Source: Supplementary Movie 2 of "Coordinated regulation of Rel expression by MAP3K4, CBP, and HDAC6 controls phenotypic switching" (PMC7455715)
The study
The authors use mouse trophoblast stem (TS) cells, either wild-type or carrying a point mutation that inactivates the kinase MAP3K4 (TSKI4). TSKI4 cells were already known to show both epithelial and mesenchymal properties. The authors ask what the NF-κB family member REL does to cell shape and behaviour.

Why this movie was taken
It is the no-doxycycline condition of a live imaging set. TSKI4 cells carry a lentiviral construct that expresses human REL when doxycycline is added; here none was added. Companion movies show wild-type cells and the same REL-construct cells with doxycycline. Single greyscale phase-contrast panel with no fluorescent marker; cells on plastic at 37 °C and 7% CO2, 20X objective, 3 x 3 stitched images. Stated interval 5 min for 28 h; the printed clock (h:min:s) runs from 0:00:00 to 27:39:12 over 297 frames, about 5.6 min per frame. Scale bar 300 µm. The condition is not labelled in the frames; it is taken from the caption and file order.

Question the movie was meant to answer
How do these cells behave over about a day without doxycycline, in position, shape and grouping?

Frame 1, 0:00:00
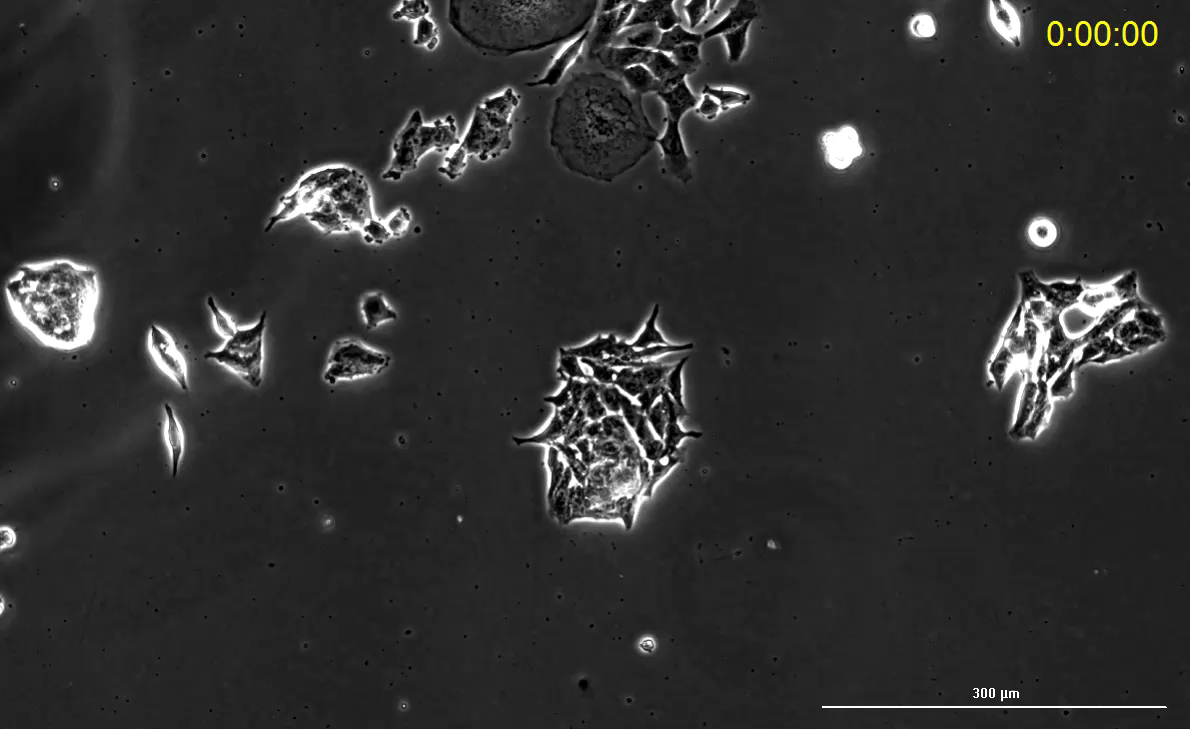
Trophoblast stem cells are the self-renewing precursors of the placenta's trophoblast lineages. In culture they typically form tight epithelial colonies held together by E-cadherin junctions, and they loosen those contacts and become motile as they move toward invasive fates. TSKI4 cells, which lack MAP3K4 kinase activity, sit between these states. Without doxycycline the REL construct should stay essentially off, so this movie records their baseline: whether cells stay grouped, wander, or change shape before REL is forced on.

The population is already mixed. In the central colony, neighbours remain packed together while edge cells extend pointed protrusions outward, so cohesion and mesenchymal-like shape coexist in one group. The colony near the left edge is more epithelial, with a smooth outline and a bright phase halo suggesting a thick, compact mound. Beside it, isolated spindle-shaped cells and a small angular cluster have few or no neighbours, while the right-hand group is looser, with gaps between elongated cells. The two very large, flat, granular cells at the top, one about 90 µm across, are probably differentiated trophoblast giant cells. Bright round cells could be dividing, dying or poorly attached. A single frame cannot show whether the spindle cells left a colony or are actually migrating.

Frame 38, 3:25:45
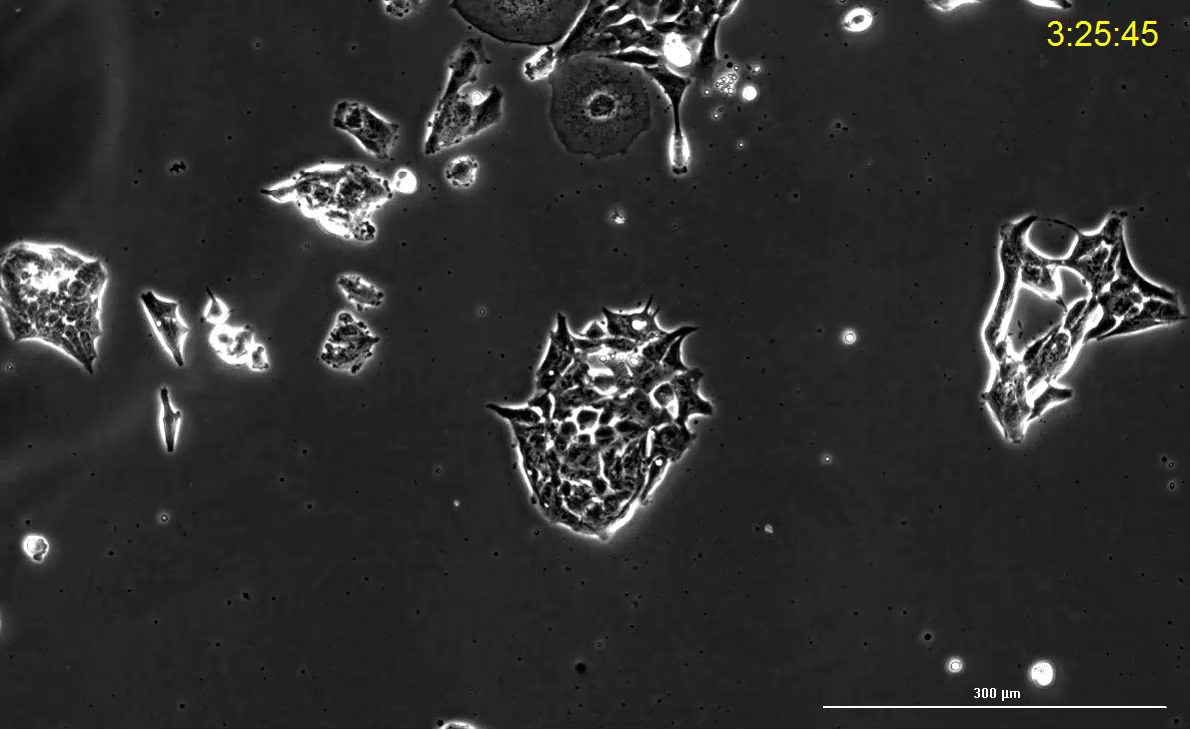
Without doxycycline, the cells remodel their groups far more than they disperse. The right-hand group shows this best: the round cell just above it was preparing to divide, since it becomes a doublet by about 1:43. Its daughters then elongate, touch the group and by 2:51 form part of its upper edge, so the group gains members through division and new contact. Below them, neighbours pull apart around a widening cell-free gap spanned briefly by fine strands, probably because traction exceeds adhesion at some junctions while others hold.

The central colony stays in place and broadens slightly; its interior cells become more polygonal while its edge keeps protruding. The left colony flattens into an angular sheet, so its initial smooth, compact outline was a passing state rather than evidence of a more epithelial identity. The nearby spindle cells move only about 20 µm or less, so elongation alone does not mean sustained migration. The bright rosette broke into drifting round cells, indicating poor attachment.

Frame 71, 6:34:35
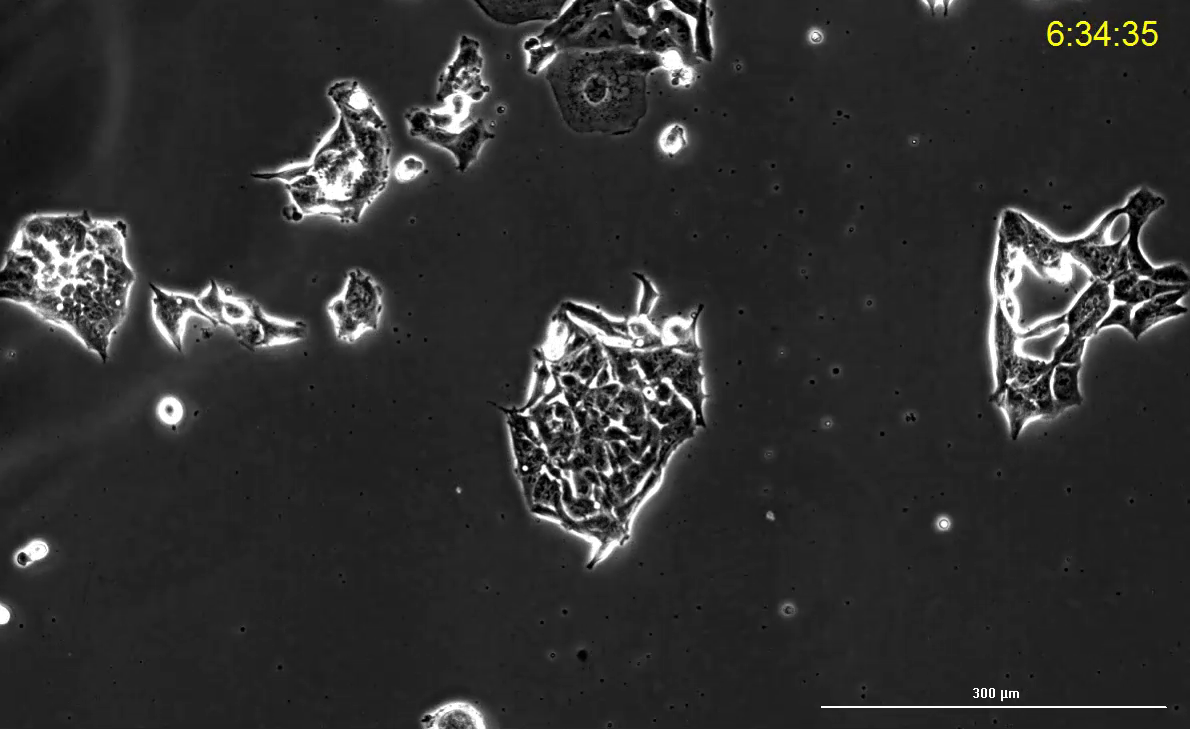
The dominant process is now aggregation: small groups gain cells by contact, and few cells leave. In the upper left, an oblong cell reaches the neighbouring cluster by about 5:31 and by 6:34 forms its curved upper arm. A small rounded cell joins the adjacent pair over the same period and spreads, while two cells below touch by 3:54 and then compact into one unit. The angular cluster near the left colony elongates and links with a spindle cell into a chain. These cells probably meet through short-range protrusion and crawling, then hold on through cell-cell adhesion, possibly E-cadherin, although phase contrast cannot identify the junctions.

Detachment also occurs: the cell tethered below the top group loses its long stalk by 5:31 and becomes compact and isolated. The lower spindle cell rounds up at 6:34, perhaps entering mitosis. The central colony remains cohesive; its right edge smooths as several spikes withdraw, while its upper edge and lower tip still protrude. The right-hand group holds together around its gap.

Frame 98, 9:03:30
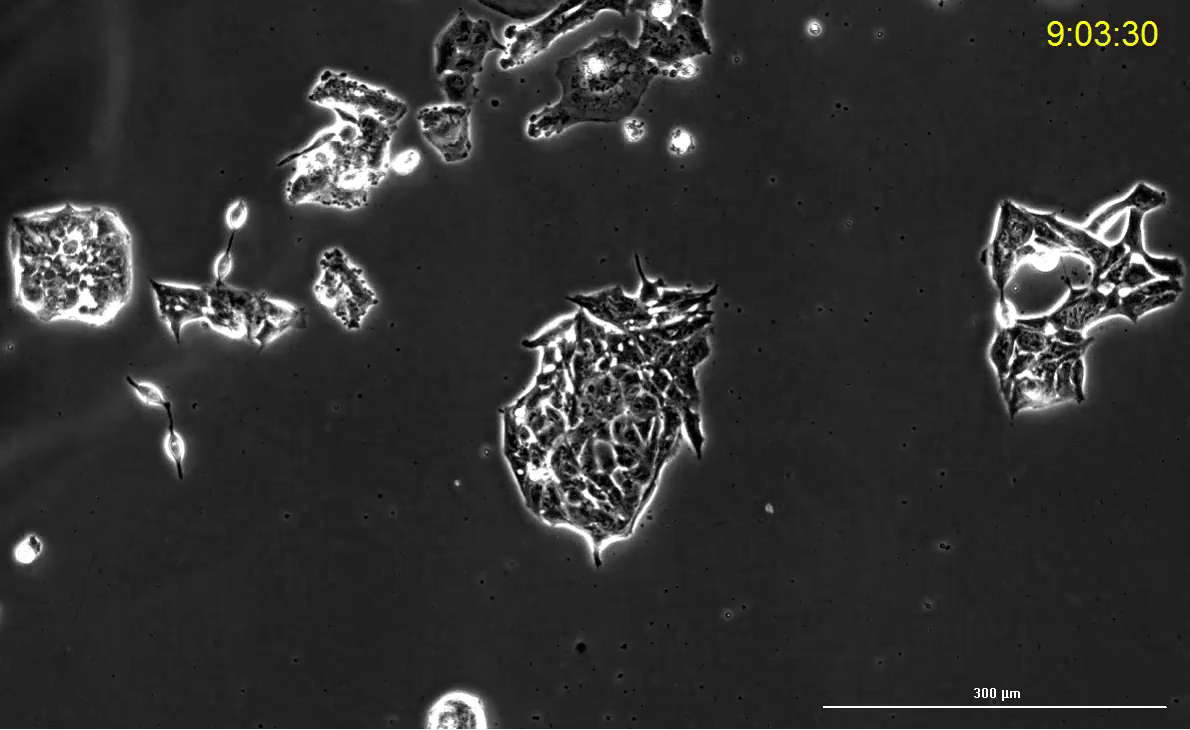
Cell division is now supplying new single cells, and the contacts made earlier are proving reversible. The lower spindle cell was indeed entering mitosis: it is a doublet by 6:51, and by 9:03 its daughters are spindles about 50 µm apart, joined by a fine strand that may be a persistent midbody bridge or a stretched contact. Two similar spindles now project from the chain near the left colony, possibly sisters, though I cannot see their division clearly.

In the upper left, the pair that had gained a cell splits by 6:51. A small cell leaves the lower partner by 8:12, crawls roughly 30 µm in the next 20 minutes and reaches the large flat granular cell by 8:46; by 9:03 that cell has lost its disc outline and draws out toward the newcomer. The original partners touch again by 9:03. Adhesion here looks weak enough to exchange.

Larger groups stay cohesive. The left colony withdraws its points into a smooth, squared outline, probably through edge contractility. The right-hand group closes its lower gap as its outer wall thins to a strand. The central colony holds its place, with spindle cells loosening along its upper edge.

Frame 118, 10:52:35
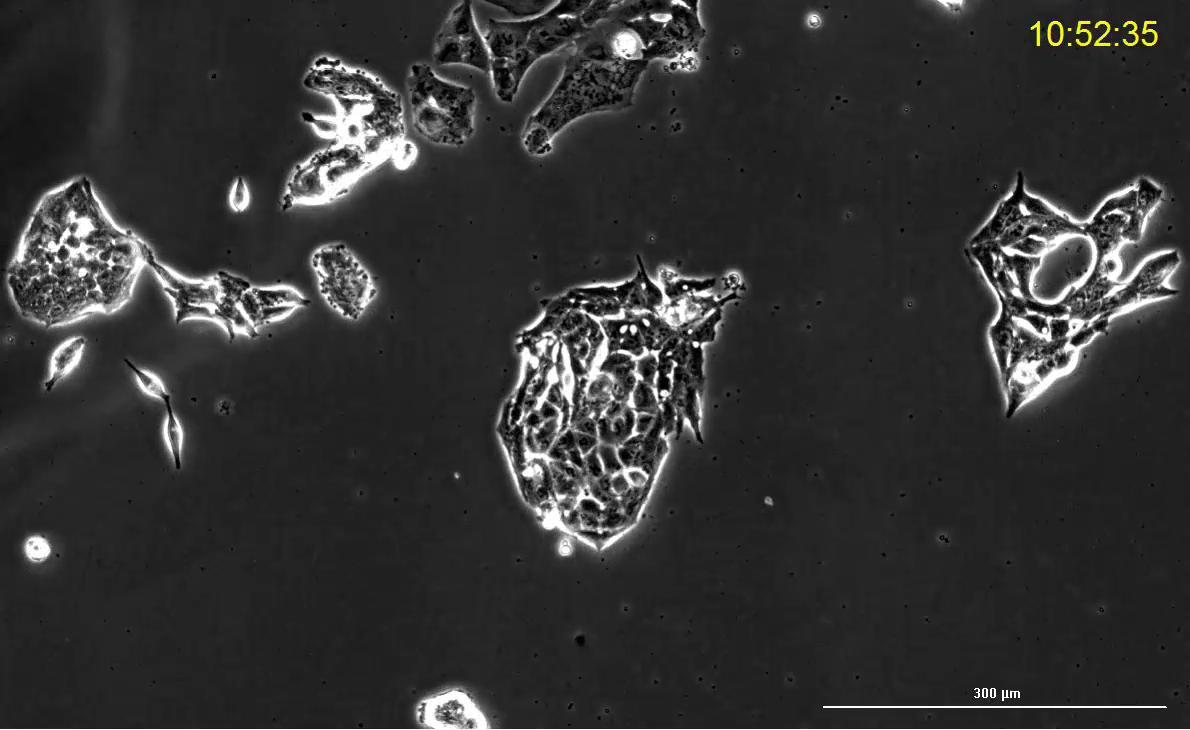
A single cell now leaves even the most compact group, so epithelial cohesion in these uninduced cells does not prevent exit. At the lower edge of the left colony, a cell protrudes at 9:20, hangs by a narrowing attachment around 10:00, and is a free spindle by 10:41. It probably pulled away by crawling as its junctions gave way, while the colony stayed sealed behind it. The colony's flank then contacts the chain by 10:41, so loss and gain occur together.

The large flat granular cell, one of the presumed giant cells, also changes state: its free margin pulls in until it tapers into a teardrop by 10:12, with the small cell that reached it forming its tip. Such polarised reshaping shows that even this cell is not fixed in form, though it does not settle its identity. Beside it, the upper partner of the split pair joins the top group by about 9:38.

The possible sister spindles part, the lower merging into the chain by 9:43, while the lower daughter pair remains linked and barely moves. In the upper-left cluster, a rounded cell becomes a probable doublet at 10:00 and then spreads, suggesting division.

The right-hand group's thin outer wall thickens as its gap becomes smaller and rounder, and the central colony's loosened upper edge is partly restored above a clearer cobblestone interior.

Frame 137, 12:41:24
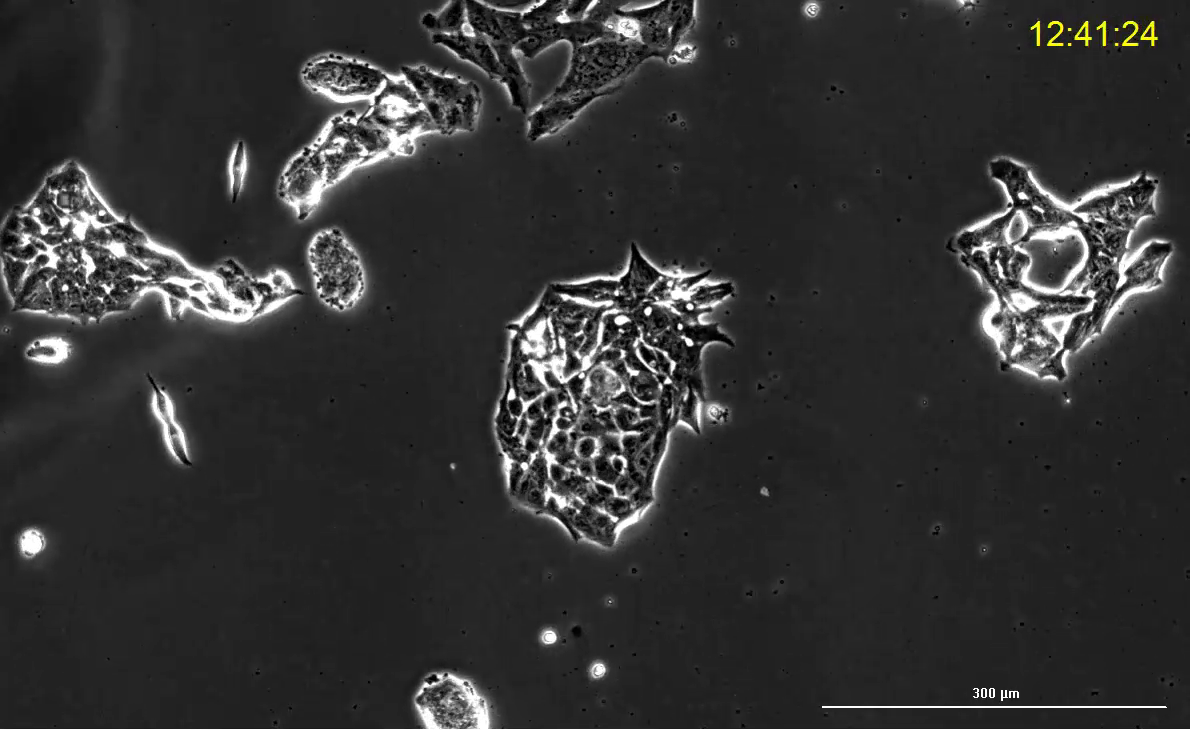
Two groups are now merging into one, turning last interval's slender contact into a shared cell sheet. The left colony tapers toward the chain by 11:27, and by 12:07 several elongated cells fill the neck. Division feeds this neck too: a cell on the chain's underside is round by 11:15, a doublet by 11:38, and spreads by 11:55. The colony also spreads and regains corners, with bright clefts between its cells, so its smooth outline was again temporary. Crawling into the neck, with adhesion holding each new contact, probably drives the rest of the merger; junctional tension may help pull it together.

The cell that left this colony shortens and stays nearby without rejoining. Its neighbouring daughter pair draws back together, the upper cell rounding briefly at 12:07 and then re-elongating against its partner. The upper-left cluster joins the flat granular cell beside it. At the chain's tip a round cell now sits beside the pointed end cell, yet the oval cell just beyond remains separate, so proximity alone does not secure adhesion.

The right-hand group withdraws its lower point, rounds up there around 11:44, then respreads, keeping its central gap. Two round cells drift away from the central colony's lower margin, more consistent with lost attachment than migration.

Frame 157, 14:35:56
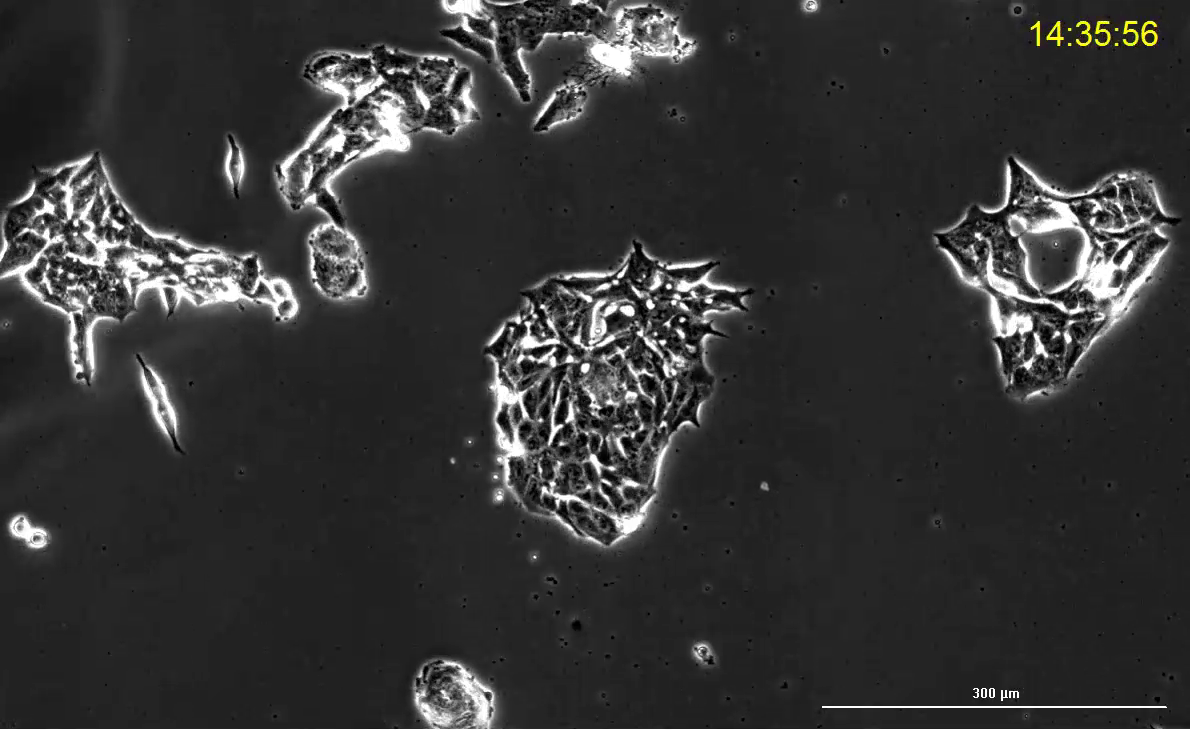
The cells again exchange contacts both ways, and one departure proves reversible. The cell that left the left colony rounds at about 13:38, moves roughly 30 µm and reattaches to the colony's lower edge by 14:18, now as a spindle. In the upper-left cluster, the lower tip extends a tapered protrusion by 14:18 that reaches the previously isolated oval cell by 14:35, so active protrusion bridged a gap that proximity alone had not.

The top group moves the other way. The large flat granular cell that forms its lower arm loses hold along its far side by 13:27 and contracts by 13:38 into a bright mass piled on the small cell at its tip. It then recoils to the top group by 14:13, trailing retraction fibres and leaving the small cell spread and separate below. The two were distinct cells beforehand, so contraction has torn a contact here, not divided a cell; the collapse may be an early step of death.

At the chain's tip, the round cell and its pointed neighbour pull in together around 13:38 and emerge side by side again, whereas a new doublet from the lone round cell suggests division.

The central colony stays cohesive while many interior cells elongate, so its cobblestone order was temporary. One left-edge cell rounds and then sheds small bodies, probably dying. The right-hand group spreads around its persistent gap.

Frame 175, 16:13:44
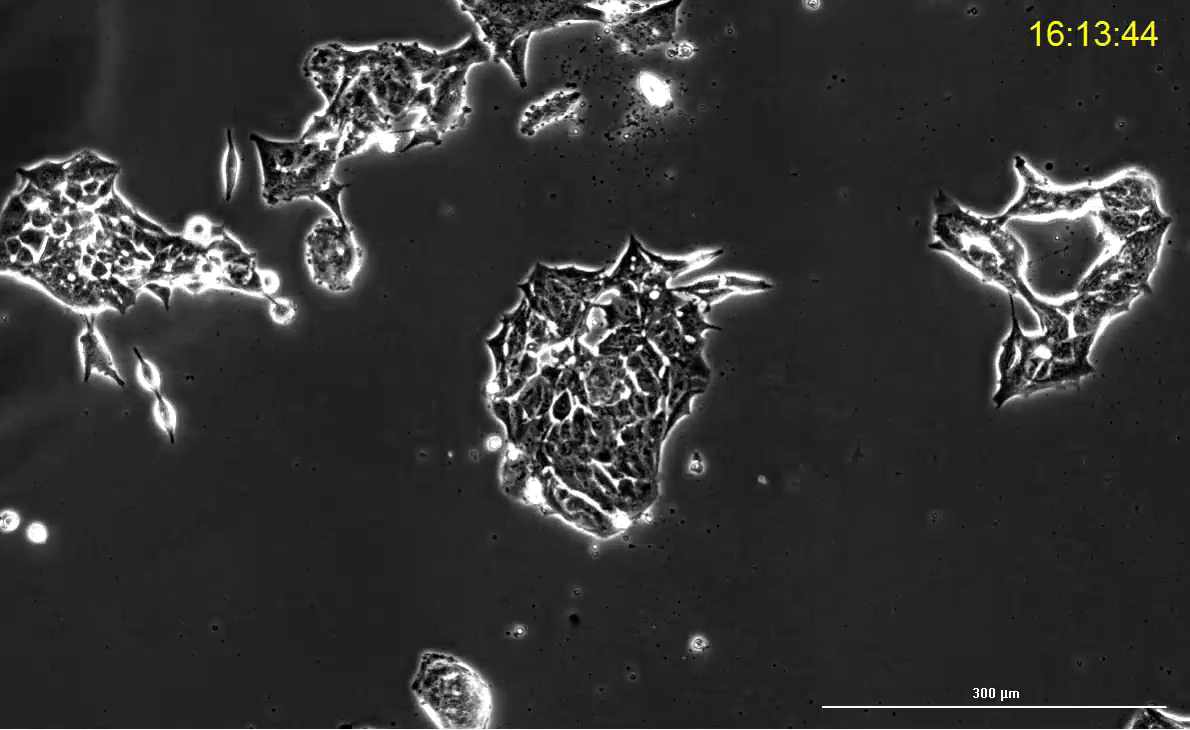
Contraction is now reshaping the right-hand group without breaking it apart. A cell at its left waist rounds by 14:53, then thins into a bridge by 15:21, while the lower rim of the central gap retreats and leaves fine strands, probably retraction fibres. The main gap widens and a second, smaller one opens beside the bridge, so adhesion holds at a few points while traction probably stretches the ring.

The left colony regains a cobblestone interior, and the central colony's becomes more polygonal while spindles project from its upper right edge. The upper-left cluster flattens its lower arm into a broad sheet and touches the top group by 16:13. The contracted remains of the large flat cell separate there amid scattered debris, so its collapse was probably death.

At the chain's tip the outer cell flattens by 15:21, rounds again by 15:56 and is then held to its round neighbour only by a thin thread, so its grip on the plastic is unsteady. The lone doublet stays round, so its division yields no spread cells so far. The free spindle resolves into two end-to-end cells without rounding, consistent with the earlier pair sliding apart.

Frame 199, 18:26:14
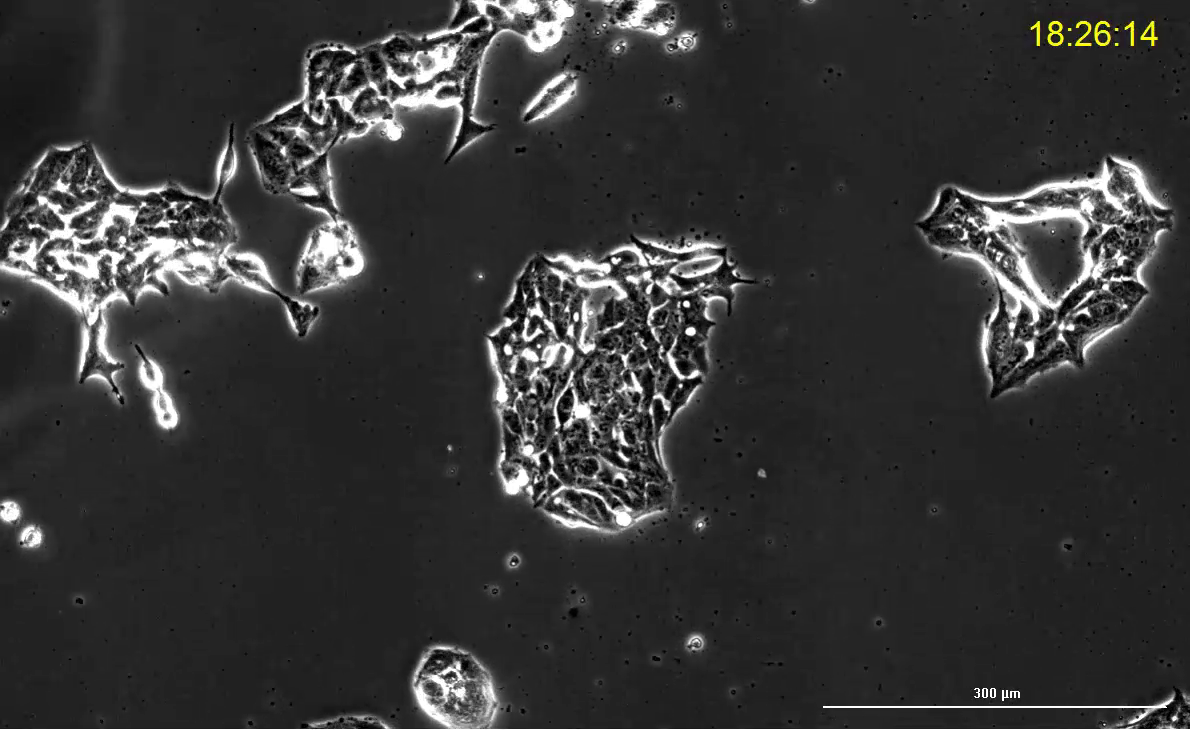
A single cell now crawls along the seam where two groups have met, the clearest local migration for several hours. It pushes out from the lower edge of the upper-left cluster by 16:36 and becomes star-shaped on fine tethers by 16:59. By 17:45 it has moved about 40 µm and joined the arm descending from the top group, then helps stretch that arm downward. Its adhesions probably loosen and re-form while its protrusions pull.

Division also adds a cell away from any colony. Below the left colony, the lower cell of the isolated pair is round by 17:57 and a doublet by 18:26, so three cells now stand in a row. Inside the upper-left cluster, paired round cells at 17:22 spread again, suggesting division there too. The small cell left below the top group instead rounds by 17:45 and re-extends as one spindle, so rounding alone does not indicate mitosis. At the chain's tip, the outer cell re-spreads by 16:36 and leads outward on its thread, its round neighbour elongating behind it.

The lone upper spindle touches the enlarging left colony by 18:26. The central colony draws its upper-right spindles into a more continuous edge, while the right-hand group narrows its gap to a triangle. The remains of the large flat cell float away, supporting death.

